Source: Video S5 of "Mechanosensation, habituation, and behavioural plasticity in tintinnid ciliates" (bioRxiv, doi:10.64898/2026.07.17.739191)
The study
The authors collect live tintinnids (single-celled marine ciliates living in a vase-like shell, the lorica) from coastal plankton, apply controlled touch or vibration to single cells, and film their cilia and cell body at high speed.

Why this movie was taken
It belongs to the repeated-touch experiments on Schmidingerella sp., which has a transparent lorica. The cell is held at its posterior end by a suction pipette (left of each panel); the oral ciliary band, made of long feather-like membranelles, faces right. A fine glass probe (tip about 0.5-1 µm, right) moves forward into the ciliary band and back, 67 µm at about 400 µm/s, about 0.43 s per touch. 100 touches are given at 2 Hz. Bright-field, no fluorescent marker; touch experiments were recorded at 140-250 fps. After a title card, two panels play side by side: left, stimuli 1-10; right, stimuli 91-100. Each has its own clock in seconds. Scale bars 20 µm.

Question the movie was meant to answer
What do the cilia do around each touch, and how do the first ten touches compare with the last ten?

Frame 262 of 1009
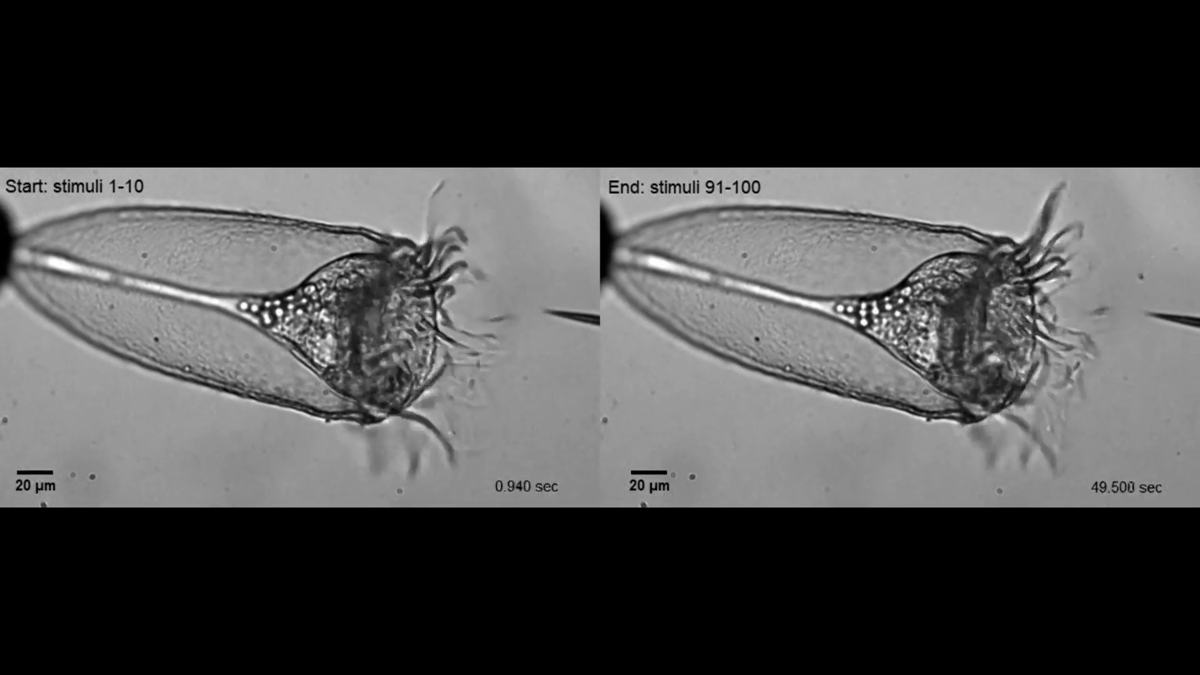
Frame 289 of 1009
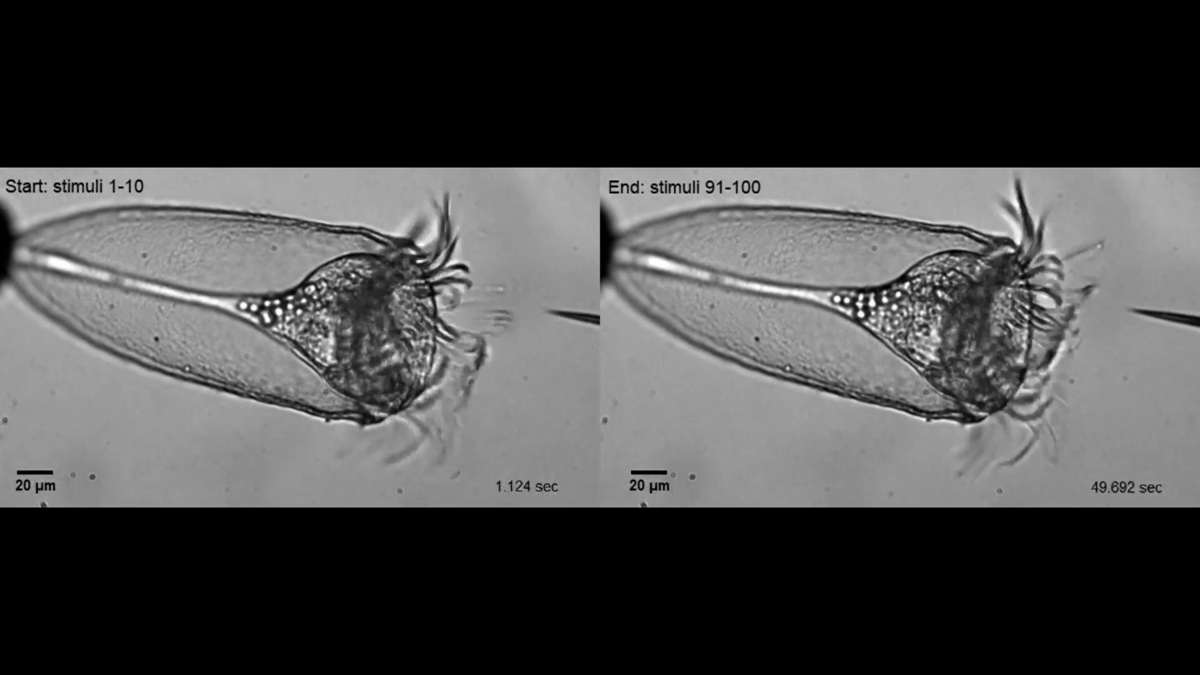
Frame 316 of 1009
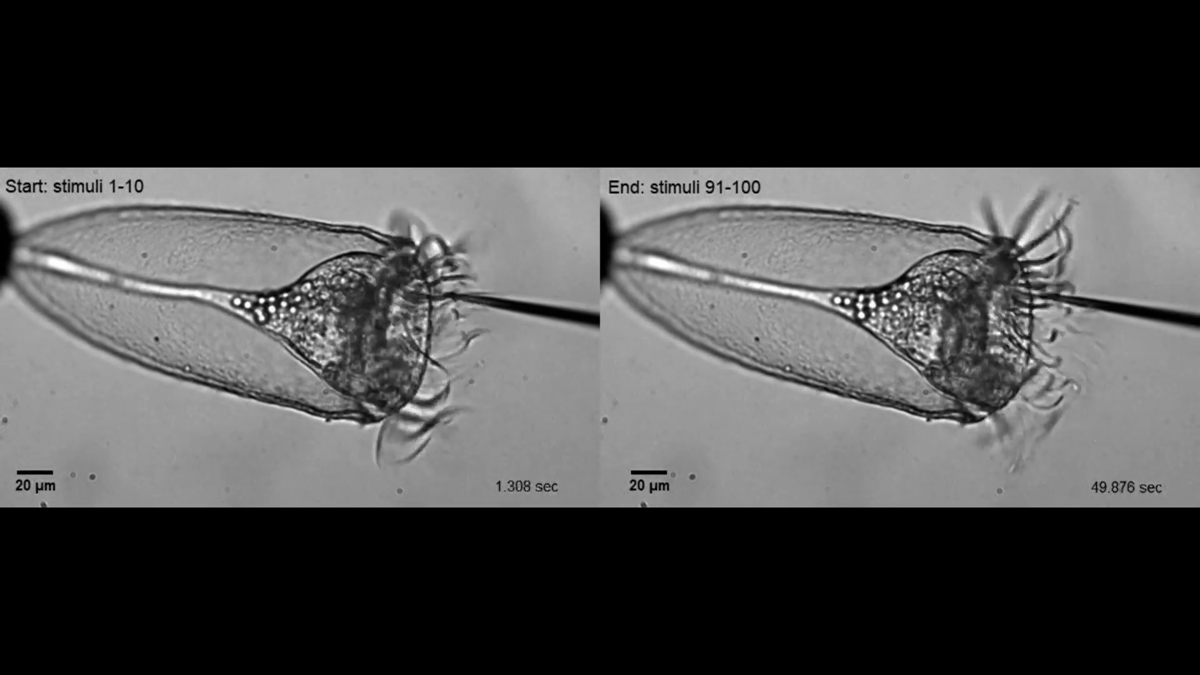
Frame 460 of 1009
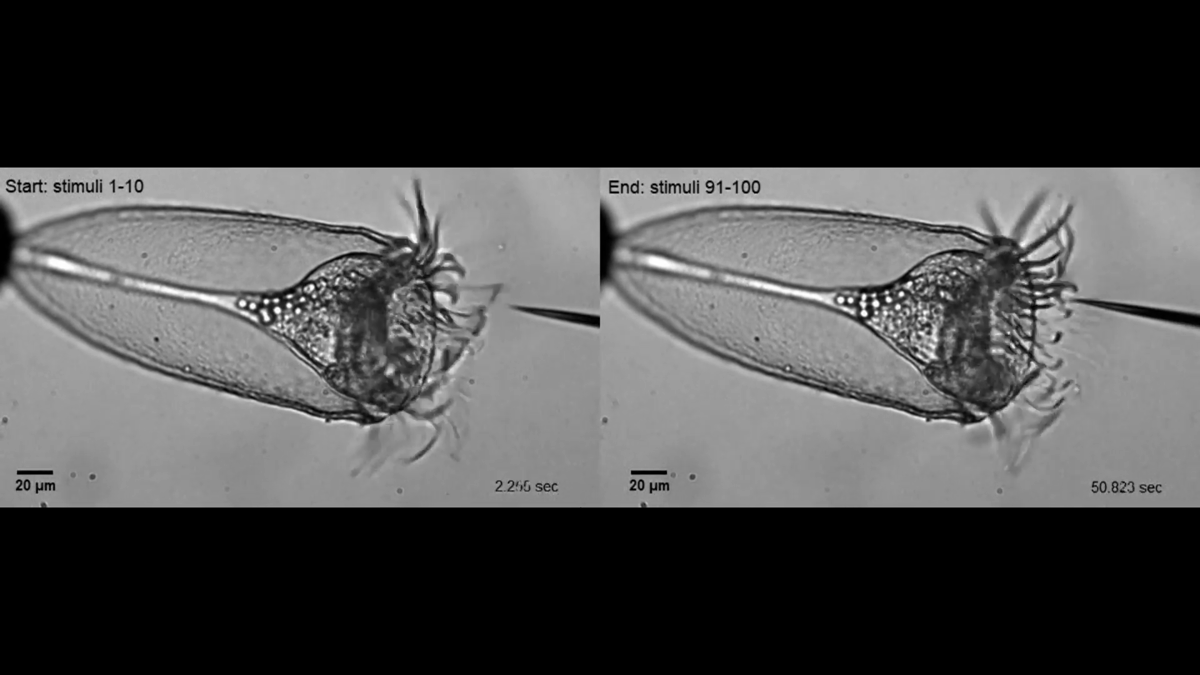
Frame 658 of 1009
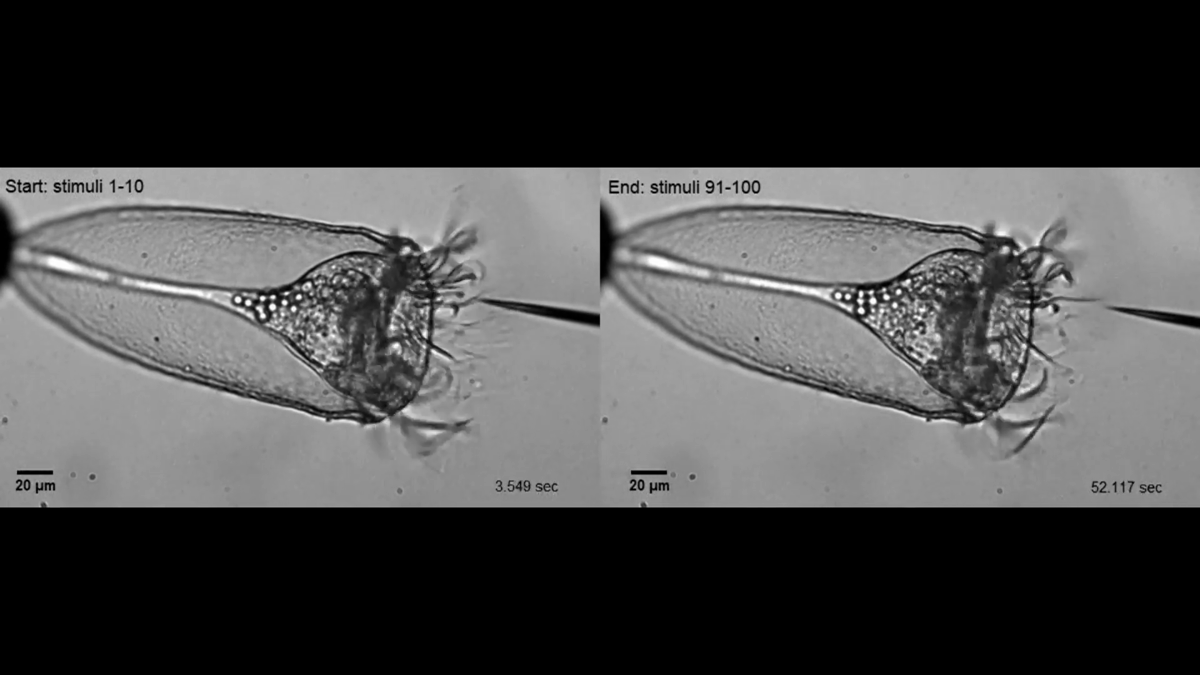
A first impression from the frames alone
Late responses fail mostly by dropping out whole, and those that fire remain full-sized. Frame-by-frame scoring gave ten beat switches in ten early touches but only four in the last ten (91, 95, 96, 99). The late switches still involve both sides of the mouth, last about 0.2-0.4 s and, at touch 99, carry the body back about 1.7 µm. Unanswered touches leave the 28 ms rhythm running at similar probe depth. A purely graded decline, such as tiring motors, would make every response smaller. Loss of probability with preserved size points instead to a threshold event, perhaps a regenerative calcium depolarisation, whose trigger has become less reliable. Voltage and calcium were not measured. The early series does shrink in duration, so there may be two phases: first a shorter output, then a less reliable trigger.

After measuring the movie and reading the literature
Worn-down touch responses skip rather than shrink
In one filmed plankton cell, all of the first ten touches but only four of the last ten made the feeding cilia reverse, and those four were clear reversals on both sides of the mouth, a pattern the source paper already reports.

What could not be tested comes first. Membrane voltage, calcium and contact force were not recorded, touches 11-90 are not in the movie, and no other opened movie has a long series. The cause of the missed responses is therefore untested.

When this tintinnid is touched on its crown of feeding cilia, it briefly beats them the other way and faster. It did so at 10 of 10 early touches and 4 of 10 late ones (91, 95, 96, 99), in one cell. During the six missed touches the cilia hold 35.5 Hz on both sides of the mouth; during the four answers that rhythm collapses on both sides. Answers and misses do not overlap in fast-to-normal beat power, waveform match and duration or body shift (1.4-1.6 against 0.4-0.8 um). Probe depth is the same for both, so a shallower touch does not explain the misses.

Several measurements cut the other way. Touches 93 and 98 show small partial disturbances, so two of six misses are not silent. Late body shift and fast power are below those of the first few touches, although body shift matches touches 5-10. My peak frequency is reliable for touch 95, less so for the others. Four of ten is not clearly above the two of about twenty untouched slots filled in what appears to be this cell's row; the case for touch-triggering rests on all four starting within a narrow time after launch.

The paper reports this finding. In Fig. 4C the row that appears to be this cell is filled at exactly 91, 95, 96 and 99, with raised beat frequency in each. The text calls reversals all-or-none, finds step-like rather than graded loss of probability, constant amplitude, early loss of duration and recovery after rest, argues against fatigue, and proposes depolarisation. The first reader's observation is right, and the interpretation is the authors' own in outline. The regenerative calcium event goes beyond the evidence in both. Fig. S6, the same metrics against time, was left unopened because my calls ran out.

One lead remains outside the paper, whose text never mentions latency, delay or onset. The first touch disturbed the rhythm about 0.06 s after the probe set off, as the tip reached the cilia; the four late answers came at 0.15-0.23 s, near deepest insertion. That would fit a rising mechanical threshold. A second measure of onset shows early and late touches overlapping, so I give it 0.3. Scoring onset against probe position across all 100 touches and several cells, or giving a deeper touch late in the series, would settle it.

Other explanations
1. Tiring motors, about 5% as main cause. For: shorter responses in the paper, smaller body shift than touches 1-4. Against: delta-F stays high in the four late answers; the paper finds constant amplitude and rules out fatigue.

2. Weaker contact late, about 10%. For: the shaft lies 1-2 px (0.5-1 um) lower in the late panel and its depth proxy is slightly smaller (12.65 against 12.84). Against: neither separates answered from missed late touches. Force untested.

3. Refractoriness or incomplete recovery, about 25% as a contributor. For: touches 0.53 s apart; early responses overlap. Against: 95 and 96 both answer, while 93-94 and 97-98 both fail. The paper argues against a simple version.

4. Spontaneous reversals landing on touches, about 8%. For: in the paper's untouched period this row shows 2 of about 20 slots filled, and 4 of 10 against 2 of 20 is not significant (one-sided Fisher about 0.08, by hand). Against: all 4 late answers cross to fast beating within a narrow 0.18-0.23 s after launch.

5. Scoring or playback artefact, under 3%: the authors' own scoring gives the same four touches.

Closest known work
Nearest opened: the source preprint 10.64898/2026.07.17.739191. Same cell (inferred), same touches, same conclusion. Left as new: only a possible lengthening of onset delay, unproven.

PMC12157217 (opened at passages): C. elegans tap habituation; probability, duration and speed habituate as separable components. Same separation; different in being an animal with neurons and population scoring.

PMC6968872 (abstract only): decrement of depolarisation in HEK cells, a possible analogue.

Known only through the preprint, not found in searches: ref. 16 Rajan, Stentor, step-like loss of contraction probability in single cells; ref. 52, Favella recordings linking depolarisation to reversal.

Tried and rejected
Matching the early panel to pre-touch-1 frames failed: the early baseline does not return to that template. Digit matching of the clock was ambiguous in 66 frames and was replaced by reading the strip. Peak-to-peak body shift overlaps less cleanly (answered 3.3-4.3 px, missed 1.75-2.6 px) and includes beat wobble, so low-passed shift was used. Tip tracking inside the cilia was unreliable, so shaft thickness stood in for depth. Onset delay disagreed between two measures, so it is kept only as a low-probability lead. Paper text and Fig. 4 were opened alongside the first measurements, so scoring was not blind.

